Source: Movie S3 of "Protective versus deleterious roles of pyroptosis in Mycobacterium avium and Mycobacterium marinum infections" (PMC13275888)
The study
The authors infect zebrafish larvae with M. avium, a nontuberculous mycobacterium, and study how macrophages and neutrophils respond, partly in comparison with M. marinum.

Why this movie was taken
It is part of the live imaging of leukocyte behaviour after local infection. Tg(mpeg1:mCherry-F);TgBAC(mpx:EGFP) larvae (macrophages mCherry, neutrophils EGFP) received about 50 CFU of E2Crimson-labelled M. avium in the tail fin at 3 days post-fertilization. Single panel; the cells shown in magenta are probably the mCherry macrophages, but the colour key is not given, and no separate bacterial colour is identified. Thin coloured lines, dots and numbers are manual tracking overlays (Fiji), not fluorescence. Confocal, 20x objective. The experiment was imaged every 1 min from 1 to 10.5 h after infection; there is no printed clock, about half of the file's frames are repeats, and the exact span of this file is unsure. No scale bar.

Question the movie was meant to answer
How do individual macrophages move in the infected tail fin, along what paths and how fast?

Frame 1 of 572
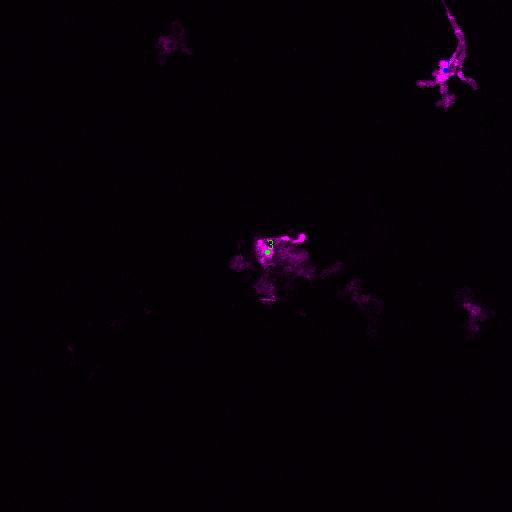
The system is the innate defence of a zebrafish tail fin: thin sheets of skin enclosing loose mesenchyme, where macrophages crawl, engulf microbes and dying cells, and work alongside faster neutrophils. Macrophages pull themselves along by pushing out actin-driven protrusions and retracting the rear, steered by cues from microbes, damaged tissue and other leukocytes. Here about 50 CFU of M. avium have been injected, and tracking individual cells will show whether they patrol, home in on a focus or settle. The signal is probably membrane-targeted mCherry driven by the macrophage promoter mpeg1, so it should outline fine processes as well as cell bodies.

At the start the infection focus is mostly a neutrophil cluster with one macrophage on it. Tracked cell 3 has a compact body and a thin process ending in a bulb. Its fainter neighbours, and the faint cells scattered across the fin, match EGFP-positive neutrophils in the neutrophil view of the same larva (Movie S4), so their weak signal here is probably bleed-through. The three-colour view (Movie S1) also places a bright bacterial clump beneath a rounded neutrophil in the cluster, which makes this the infection focus. A second tracked macrophage stands apart, with several short arms on one side and a long extension on the other, a shape suggesting active probing or migration. One frame cannot give direction or speed.

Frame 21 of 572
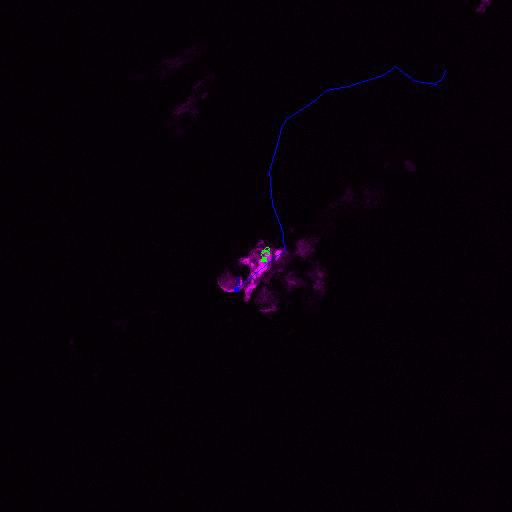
The macrophage that stood apart has been recruited to the cluster and is beginning to embrace a neutrophil there. It first probes with several arms while barely advancing. It then keeps the branches on one side as a forked front, the earlier long extension becomes its trailing tail, and the body stretches into a thin strand. Speed rises with this polarisation, probably because actin-driven protrusion is concentrated at one end while myosin contraction pulls up the rear. The path turns in an arc towards cell 3, as expected if the macrophage picked up a local attractant, though the tissue's layout could also have shaped it.

On reaching cell 3 the newcomer does not stop at the edge but threads across the cluster in about two minutes and sends two arms around a rounded, EGFP-positive neutrophil on its far side (identified in Movies S1 and S4). Cell 3 stays put and becomes a sphere whose membrane signal encloses fading EGFP, so it has probably wrapped a rounded neutrophil already. The faint cell near the cluster that migrates off and leaves the field is a neutrophil, so the two leukocyte types are moving independently around the same focus.

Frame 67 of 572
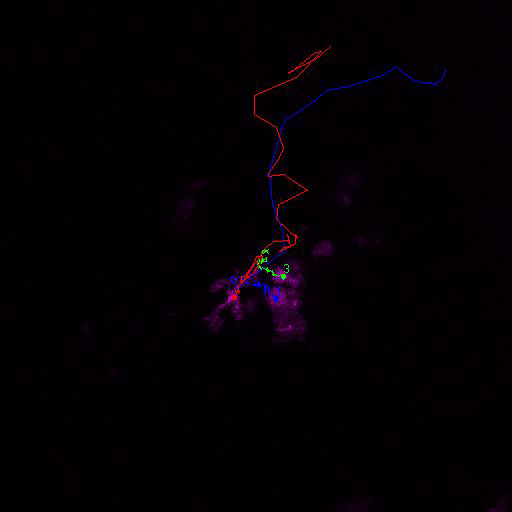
The first recruit has engulfed a rounded neutrophil. Its arms close into a complete membrane ring around the EGFP-positive cell by frame 23, about three minutes after first contact, so the smooth sphere with a bright rim is a macrophage stretched over its meal rather than a swelling, lytic cell. The enclosed EGFP drops to about half within the next six minutes and is largely gone by frame 37, while free neutrophils beside it still shine, probably because the phagosome acidifies and digestion begins. Cell 3 is a similar sphere. With their cargo, both stop travelling; the recruit is drawn back against the cluster, and both later shift the same way as the cluster, so tissue drift or crowding may contribute to that.

A second macrophage, cell 4, arrives along nearly the route the first took. It shuttles back and forth, then migrates branched and with a brief sidestep, touches another rounded neutrophil at the cluster's edge, and slides past cell 3 to the far side, where it spreads forked protrusions. Two arrivals by one path strengthen the case for a lasting local attractant, though a shared tissue corridor would also guide them.

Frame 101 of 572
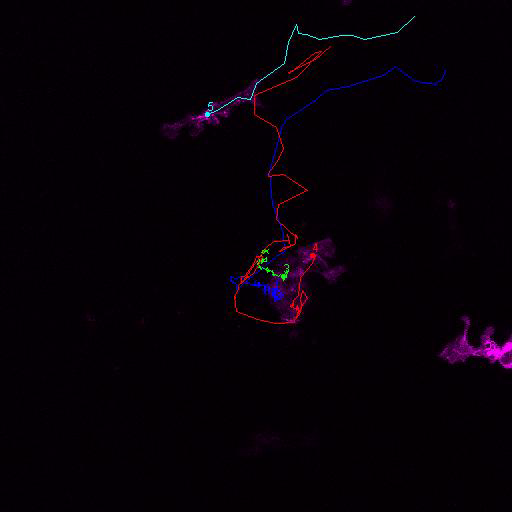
Macrophages around the cluster differ in whether they stay or keep searching. Cell 4, which had seemed to settle on the far side, instead makes a nearly complete circuit. It sweeps quickly around the cluster's edge, slows and shuttles back and forth there, then travels along the opposite flank and reaches a rounded neighbour, an EGFP-positive neutrophil, where branched processes now point away from the crowd. This stop-and-go path suggests local sampling for microbes, dying neutrophils or contacts. Cell 3 and the first recruit, which appear to have swallowed neutrophils, barely move, so these two are retained while cell 4 remains mobile; a full phagosome may be part of the difference.

Cell 5 enters near where the earlier recruits started, pauses and turns, then speeds up as a thin strand with a lobed front. It crosses cell 4's old route but continues past the turn towards the cluster, so that route does not dictate every macrophage's path; cell 5 may not sense or respond to the cue. A bright, branched macrophage has also appeared at the field's edge, its destination still unknown. The fainter cells darting around the cluster are mostly neutrophils.

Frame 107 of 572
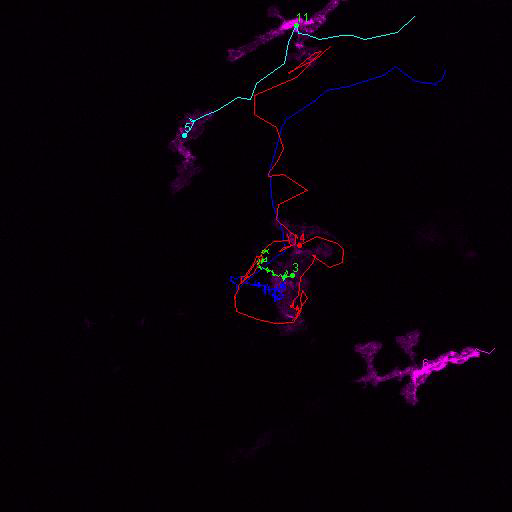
More macrophages are entering, and they steer by extending several protrusions before committing the cell body. Cell 6, the bright newcomer from the field's edge, first sends out a long thin stalk while its body lags. Lobed side branches grow and shrink along the stalk, and as its tip stalls the thick body slides forward to a branch point. Probably actin-driven branches compete until one or two hold, then contraction pulls the rear along. The stalk points past the cluster, so its target is unclear.

Cell 4 wraps closely around the rounded neutrophil, then returns to its arrival point on the cluster, closing its circuit. Unlike the first recruit, which closed a ring over its neutrophil within minutes, cell 4 lets go and leaves the neutrophil in place, so contact alone does not commit a macrophage to engulfment.

Cell 5 pauses, then extends a new front sharply to one side, and its body follows. My suggestion that it may not sense the cue is therefore weaker, although it is not heading directly for the cluster. Cell 11, long and branched, enters where cell 5 earlier turned, hinting at a shared entry route.

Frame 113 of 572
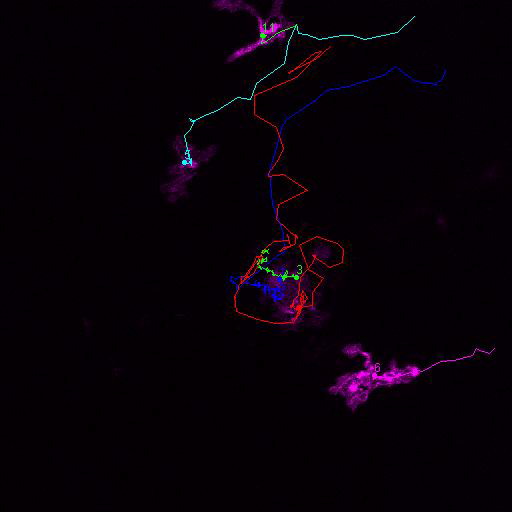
Cell 6 is now choosing between competing protrusions, and its body follows the winner. The side branches nearest the body withdraw while the front forks: one arm broadens into a fan facing the cluster, another grows onward. Bright membrane from the thick body moves into the onward arm, another branch lengthens and retracts, and the fan shrinks to a thin stalk with a small lobe. So cell 6 advances alongside the cluster without yet turning to it; if it senses the cue, the response is weak, or tissue structure is steering it.

Cell 4 reverses part of its circuit, slipping quickly down the near flank, then stalls at an earlier stopping place and briefly extends a process outward. The rounded neighbour it had wrapped remains in place, supporting contact without engulfment.

Cell 5 advances briefly, then stalls with short protrusions on several sides, as if its polarity has weakened. Cell 11 slides towards its own stalled tip while sprouting new branches elsewhere; it has not followed cell 5's turn, so any shared route ends there. Cell 3 remains retained.

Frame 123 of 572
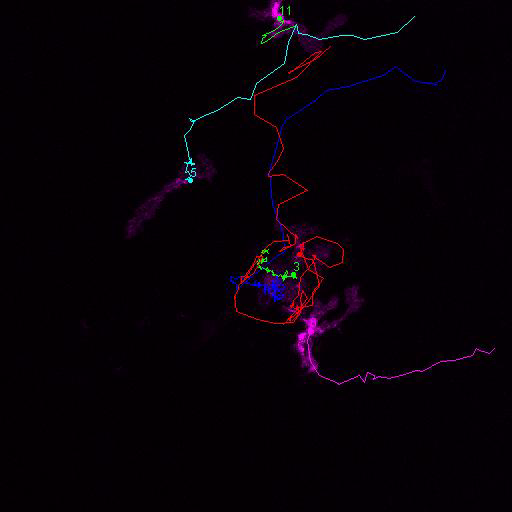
Cell 6 has now been recruited to the cluster, so my earlier reading of a weak response or overriding tissue structure looks wrong. Its first cluster-facing stalk withdraws while the body stalls and shuttles; the front then splits into opposed arms, and the one facing the cluster wins. The body turns sharply and speeds up, pulling in its rear, and a side branch pointing away is retracted. At the cluster's edge, it sends forked processes along the flank. Arrival from a different side favours a local attractant over a single tissue corridor, probably by stabilising actin in the favoured arm.

Cell 4 drops to the lower edge, then runs back past the rounded neighbour to its arrival point. It turns back before cell 6 arrives, so contact repulsion is unlikely to have started this.

Cell 5 regains polarity, growing a long process away from the cluster while its body barely moves. Cell 11 backs up, extends a long arm and then withdraws it. Cell 3 and the first recruit stay retained.

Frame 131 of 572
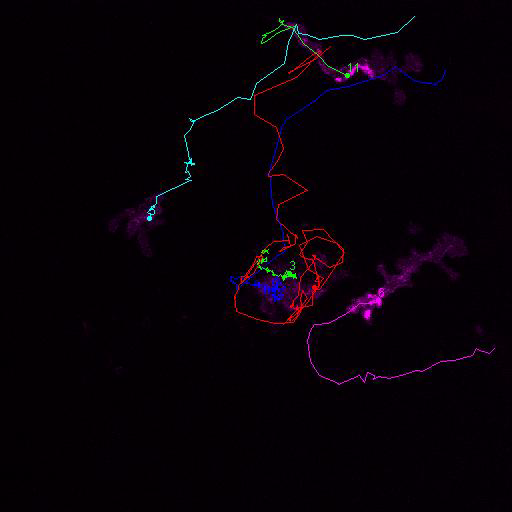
Cell 6 is now leaving the cluster, so calling it recruited was premature: it touched the edge and moved on. Its body passes the branch point into the arm facing away. A cluster-facing lobe persists beside it for a while, then disappears, as the outward arm forks and lengthens into a long stalk with the bright body trailing. Any attractant here is therefore too weak, or cell 6 too insensitive, to hold it. Cell 4 extends a process towards cell 6, perhaps touching it, but only after cell 6 has turned, so contact repulsion probably did not trigger the departure.

Cell 4 circles the rounded neighbour again and returns down the flank, still without visible engulfment. Repeated circling fits close inspection, or simply following the surface.

Cell 11 reverses polarity: its earlier branches withdraw while a lobed process on the opposite side leads, and its body accelerates away from the cluster. Cell 5's body moves quickly into its long process, then slows and branches into several arms, apparently reassessing direction. Cell 3 and the first recruit remain retained.

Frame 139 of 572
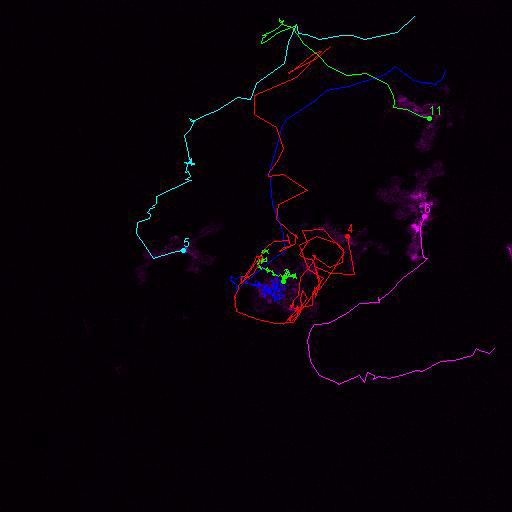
The searching macrophages reorient by splitting the front and moving into one arm. Cell 6 runs quickly along its stalk away from the cluster, then forks: a hooked side arm broadens while the original forward arm shrinks to a stub. Its body slows at the fork, bends into the side arm and speeds up, pulling in its rear. Probably Rac- and actin-driven growth stabilises the winning arm while contraction empties the loser.

Cell 11 turns towards the interior behind a branched front, stalls, withdraws it and veers outward, then extends a process towards cell 6. The two now face each other across a narrowing gap; a shared cue is possible, but so is chance.

Cell 5 also reverses: a process grows towards the cluster and its body follows, so its earlier movement away was not a lasting departure. Cell 4 returns to the rounded neighbour, then swings outside its previous loop with branches pointing outward, loosening its hold on the cluster. Cell 3 remains retained.

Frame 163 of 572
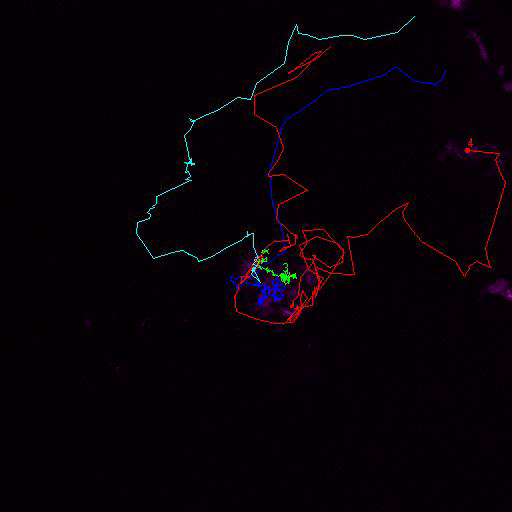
The cluster exchanges macrophages: cell 5 joins while cell 4 leaves. Cell 5 runs quickly to the edge, pauses, then turns sharply inward and threads in beside the retained cells. Its approach from the side opposite cell 6's supports a local attractant, and my suggestion that cell 5 may not sense the cue now looks wrong. Whether it will stay is open.

Cell 4 ends its long inspection and heads straight for cell 6, which stalls in a broad, branched shape as they meet. Cell 4 then veers past with a long process leading, and cell 6 abandons its forward arm, reverses and trails it outward. Simple contact repulsion would drive them apart, so contact probably reset their polarity while a shared cue or tissue path set the direction. They soon separate: cell 6 continues to the field's edge, whereas cell 4 turns sharply along the edge and then inward.

Cell 11 runs outward, stalls at the edge and its track ends, so it was not converging with cell 6. Cell 3 remains retained.

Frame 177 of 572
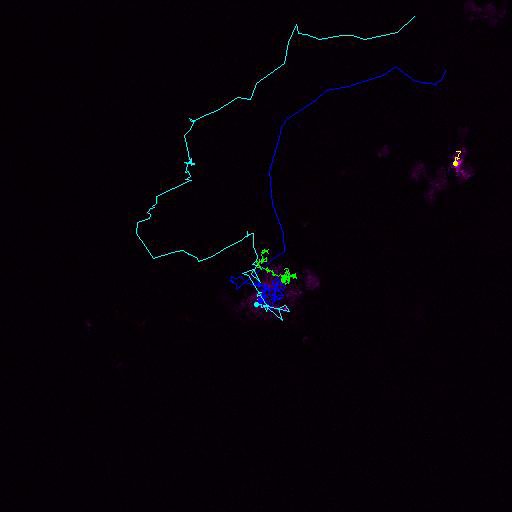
Cell 5 has joined the cluster but is not yet fixed in it. It runs quickly from its entry point to the far edge, shuttles there in short reversals, then doubles back towards the opposite flank. Unlike cell 4, which mostly circled the outside, it crosses among the retained cells, probably sampling them for microbes or debris. Cell 3 hardly moves, so close contact with arrested neighbours does not by itself stop a macrophage.

Cell 4 completes its departure: it stalls with processes extended in opposite directions, commits to the one facing away and speeds off past the first recruit's starting point, where its track ends. The cluster's cue evidently no longer holds it, perhaps through desensitisation or a competing signal. The rounded neighbour it inspected remains, again arguing against engulfment.

Cell 7 appears near cell 4's stalling place, brightening with little displacement, so it probably rose into focus from another depth. Fainter patches lie on its cluster-facing side, but whether they are its branches or other macrophages is unclear.

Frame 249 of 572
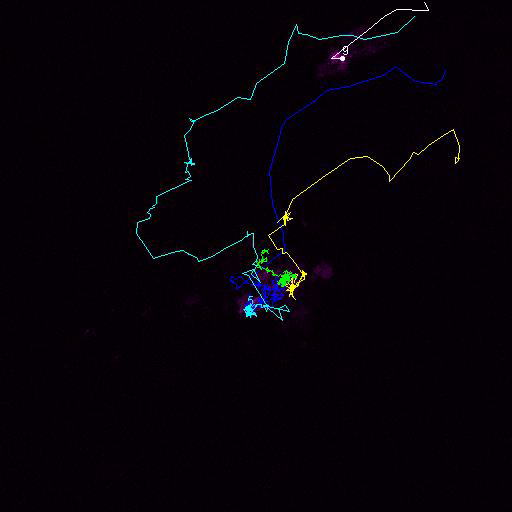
The cluster recruits and holds another macrophage, cell 7. After a brief move away, it polarises behind a forked, cluster-facing front, so the fainter patches beside it were probably its own branches. It then runs fast as a stretched strand, pauses short of the cluster and slides in beside cell 3, where its path collapses into short reversals over a rounded, EGFP-positive neutrophil. Its long approach is separate from cell 5's and only joins the first recruit's route near the end, which favours a persistent local attractant over one tissue corridor.

Cell 5, previously still shuttling across the cluster, now jitters on its far edge. Cells 5 and 7 have thus switched from travelling to local probing, probably through adhesion, feeding or confinement; for cell 7 the neutrophil beneath it is a likely target, though uptake is not shown. The exchange also runs outwards: a faint, EGFP-negative macrophage stretches away from the cluster's edge from about frame 215 and is clear of it by frame 231.

Cell 12 shows that the cue does not compel every cell. It enters brightly, shuttles at the field's edge and reaches cell 7's starting place with a long process extended along cell 7's route, but then reverses and its track ends. Cell 9 has now entered near cell 5's entry point and makes a fast run inward before a short reversal; its destination is open.

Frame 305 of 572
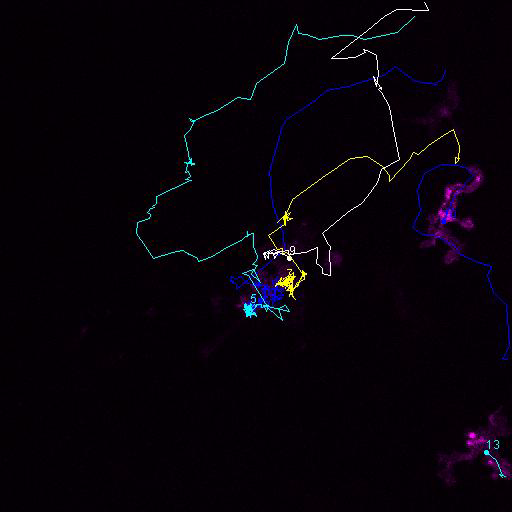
The cluster is still recruiting: cell 9's short reversal gives way to a turn, a brief shuttle and then a fast run. It bends sharply towards the cluster behind a long, forked front, skirts the rounded rear of a neutrophil at the edge without taking it up, crosses quickly to the far side, then slows into back-and-forth steps and partly returns. Its approach crosses cell 7's route without following it, which again favours a local attractant, still active, over a fixed corridor. Cells 5 and 7 remain retained, and at different targets: in the three-colour view of this larva (Movie S2) the bright bacterial clump lies under cell 5's tangled track, whereas cell 7 stays beside a rounded neutrophil. Holding or feeding on bacteria is therefore a likely reason for cell 5's arrest. Cell 3's track has ended without a visible rupture, so its fate is unknown: death, dimming and loss of focus are all possible.

Cell 10 enters brightly and advances inward, splits into two thick arms, follows the cluster-facing one, then loops and doubles back, sprouting several branches. It probably failed to stabilise one front, because the cue was weak there or because it met an obstacle. Cell 13 and an untracked macrophage have also entered, so the supply of searching cells continues.

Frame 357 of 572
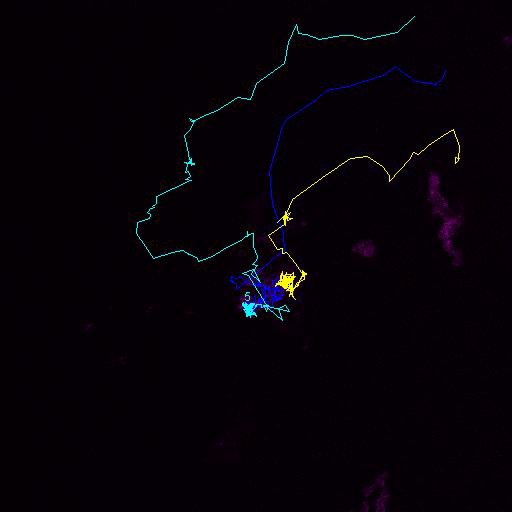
The macrophage response is now split between a retained group and passing searchers. Cell 9 becomes retained: its run collapses into short, tangled reversals on the near flank of the cluster, until its track ends without visible departure or rupture. Cells 5 and 7 stay confined close by, so several arrivals have exchanged travel for local probing, probably because adhesion, feeding or crowding holds them.

Cells 10 and 13 are not captured. Cell 10 resolves its competing arms by running quickly back to the field's edge and leaving. Cell 13 advances inward as a broad, branched cell, then narrows, turns sharply away and exits. The cue may be weak at their distance, or these cells less responsive. Fainter, untracked macrophages then appear, one stretched out where cell 10 had been, so traffic continues.

The rounded body cell 9 skirted creeps slowly away from the cluster while the retained cells hold position. It is the rear of a live neutrophil: in the neutrophil view a long, branching EGFP front reaches outward from it and pulls at the body. So this is a neutrophil leaving the focus under its own polarity, slowed by a rear that hardly deforms, rather than a macrophage pushed out by its neighbours.

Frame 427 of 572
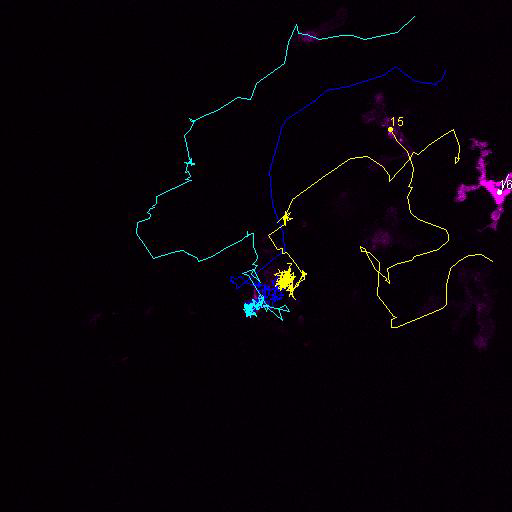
Macrophages meet the neutrophil that was creeping away from the cluster, and it breaks up. Cell 15 enters and moves inward with a broad, branched front, turns, and by frame 396-397 spreads its lobes over the neutrophil's rounded rear. Within minutes the neutrophil's extended front falls into separate EGFP-positive pieces, and EGFP over the rounded body drops to almost nothing by frame 408, while the body itself stays visible in the macrophage channel. Cell 15 makes a short reversal and return and withdraws quickly with EGFP-positive material overlapping it, so it may have torn off or swallowed part of the neutrophil; alternatively the neutrophil was already dying. A second, fainter macrophage runs in from the far side during the contact. The rounded body now has a faint halo, so this macrophage has probably taken over the remains.

Cell 15 then bends away from the cluster and crosses cell 7's old route without following it. Local signals from the neutrophil may have outweighed the cluster's cue, or that cue is now weak at this distance. Cell 14 passes through, entering far from the cluster, then curving back out. Cell 16 has just entered brightly with several competing arms and no settled front. Cells 5 and 7 remain retained, although cell 5 creeps slightly inward from the far edge, so its confinement still allows slow motility.

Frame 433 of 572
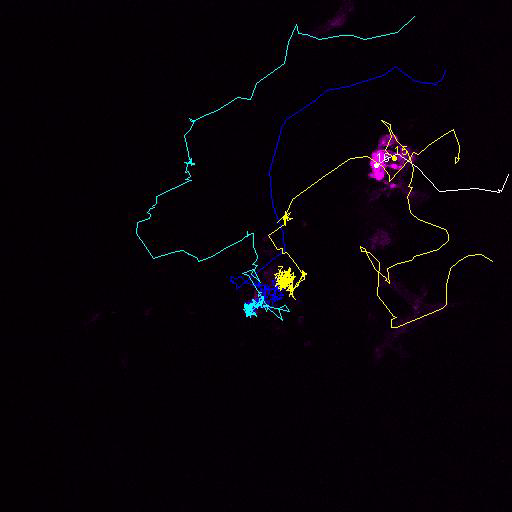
Two searching macrophages converge on a crawling neutrophil outside the cluster and briefly trap it. Cell 16 withdraws its competing arms, commits to an inward forked front and stretches towards cell 15, its body following fast. In the neutrophil view an EGFP-positive neutrophil runs into the gap between the two. Cell 16's front then opens into a lobed ring, and at frame 430 the neutrophil lies across the ring and its dark centre; bright membrane flows in as the body catches up. The ring is therefore best read as membrane spread around a live neutrophil. Cell 15, which had been withdrawing, turns back as the ring forms and runs into it; the cells overlap, then 16 lies on the far side with 15 within the lobes.

The capture fails: by frame 433 the neutrophil is slipping out from the macrophages with its front extended. A motile neutrophil is evidently harder to enclose than the rounded one engulfed early in the movie. Cell 15's reversal argues against contact repulsion and suggests that the neutrophil, or signals from it, drew both macrophages; chance is still possible, and the overlap makes the cells' boundaries uncertain.

The faint rounded body left from the earlier neutrophil encounter is not their target. Cells 5 and 7 stay retained, while a faint, untracked macrophage moves inward across cell 15's entry route.

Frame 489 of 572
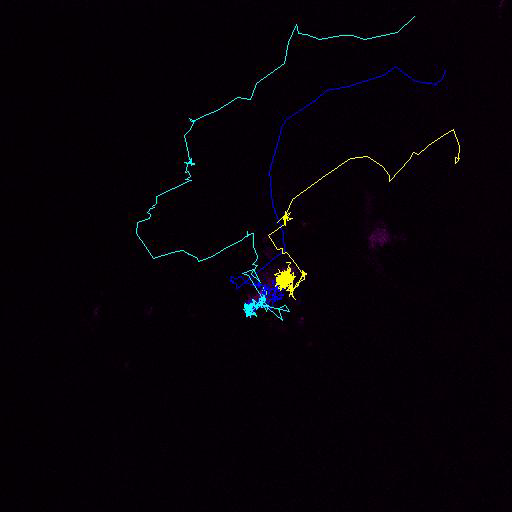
Searching macrophages now probe and leave, while the retained group persists. Cell 15 breaks from cell 16 and runs quickly towards the cluster, but stalls in short reversals near where cell 7 once paused. It then retraces its path, passes the meeting site and exits. Because it turned back so much closer this time, distance alone no longer explains its failure to join; the cue may have faded, or cell 15 may respond poorly.

Cell 16 stays at the meeting site after both its partner and the neutrophil have gone, shuttling as its ring persists with an EGFP-free centre, opens into radiating arms and then opposed ones, and curls again. The ring therefore no longer holds the neutrophil, and its curled protrusions outlast the escape. Its body then commits outward, runs fast, shuttles near the field's edge and leaves.

A faint untracked macrophage, probably the one I described as moving inward, also migrates out, branched and then stretched. Cells 5 and 7 remain confined, with cell 5 creeping slightly inward. The rounded body outside the cluster stays in place without EGFP and puts out thin processes in the macrophage channel, as expected if a macrophage now holds the neutrophil's remains. Neutrophils have almost vanished from the field: one rounded neutrophil, in the cluster beside cell 7, is all that the neutrophil view still shows.

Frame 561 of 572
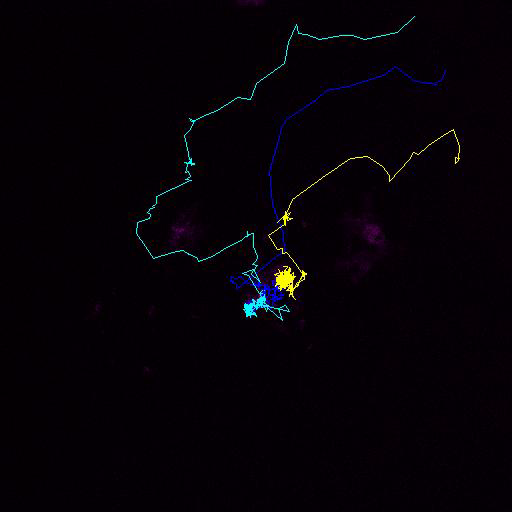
The last neutrophil of the cluster disappears while the retained macrophages hold. In the neutrophil view, the rounded cell beside cell 7 keeps its EGFP until about frame 506, sheds or extends a bright piece, then fades to nothing by about frame 524. This is too quick for bleaching; death, lysis or digestion by a macrophage could all do it, and the macrophage channel shows neither rupture nor a closed ring. Cells 5 and 7 stay within their tangled tracks, each no wider than about one rounded neutrophil.

The macrophage outside the cluster, which probably carries the earlier neutrophil's remains in its rounded, EGFP-negative body, probes without travelling. Processes reach towards the cluster, then one becomes a long, thin, curved arm, which gives way to a broad cluster-facing lobe. Its body shifts only slightly. Actin seems to build protrusions that never win enough adhesion or rear contraction to pull the cell forward, and a bulky meal may hold it back. The patchy lobes on its near side at the end belong mostly to a neutrophil brushing past it.

Small, quick cells now cross the field, and one lies inside cell 5's old loop. They are EGFP-positive, so a fresh set of neutrophils is patrolling the fin; no new macrophage capture is seen.

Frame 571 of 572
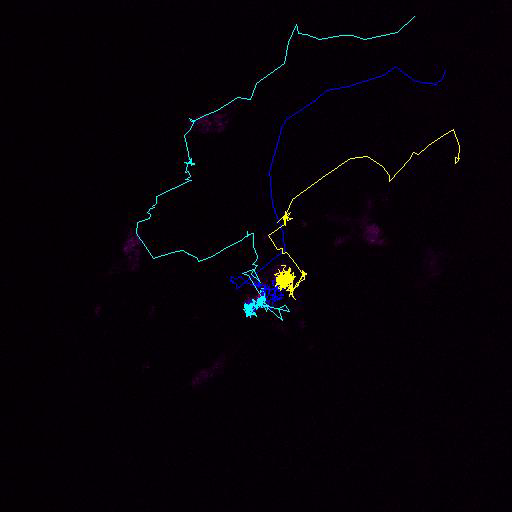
Fast cells are still crossing the fin, but they are neutrophils, and none is captured while the retained macrophages hold. All four small untracked cells in this frame carry EGFP in the neutrophil view. The one inside cell 5's old loop runs outward, stretches into a curved strand, then makes a U-turn and returns to the loop's outer edge. A second enters and follows much of cell 5's early route, so a preferred path through the tissue may guide neutrophils and macrophages alike. The neutrophil that brushed the macrophage outside the cluster goes on across the cluster itself and comes out on the other side as an elongated cell, in about ten minutes. A fourth migrates in and passes the cluster.

That crossing shows that the focus no longer stops neutrophils as it did at the start, when they crowded there; the cue may have faded, or the bacteria may now be enclosed in macrophages.

The weakly polarised macrophage sends a long process towards the cluster, partly withdraws it and stays put. Cells 5 and 7 remain confined. Macrophage retention therefore seems to depend on local contact or cell state, probably adhesion or feeding, rather than a cue that captures every passer-by.

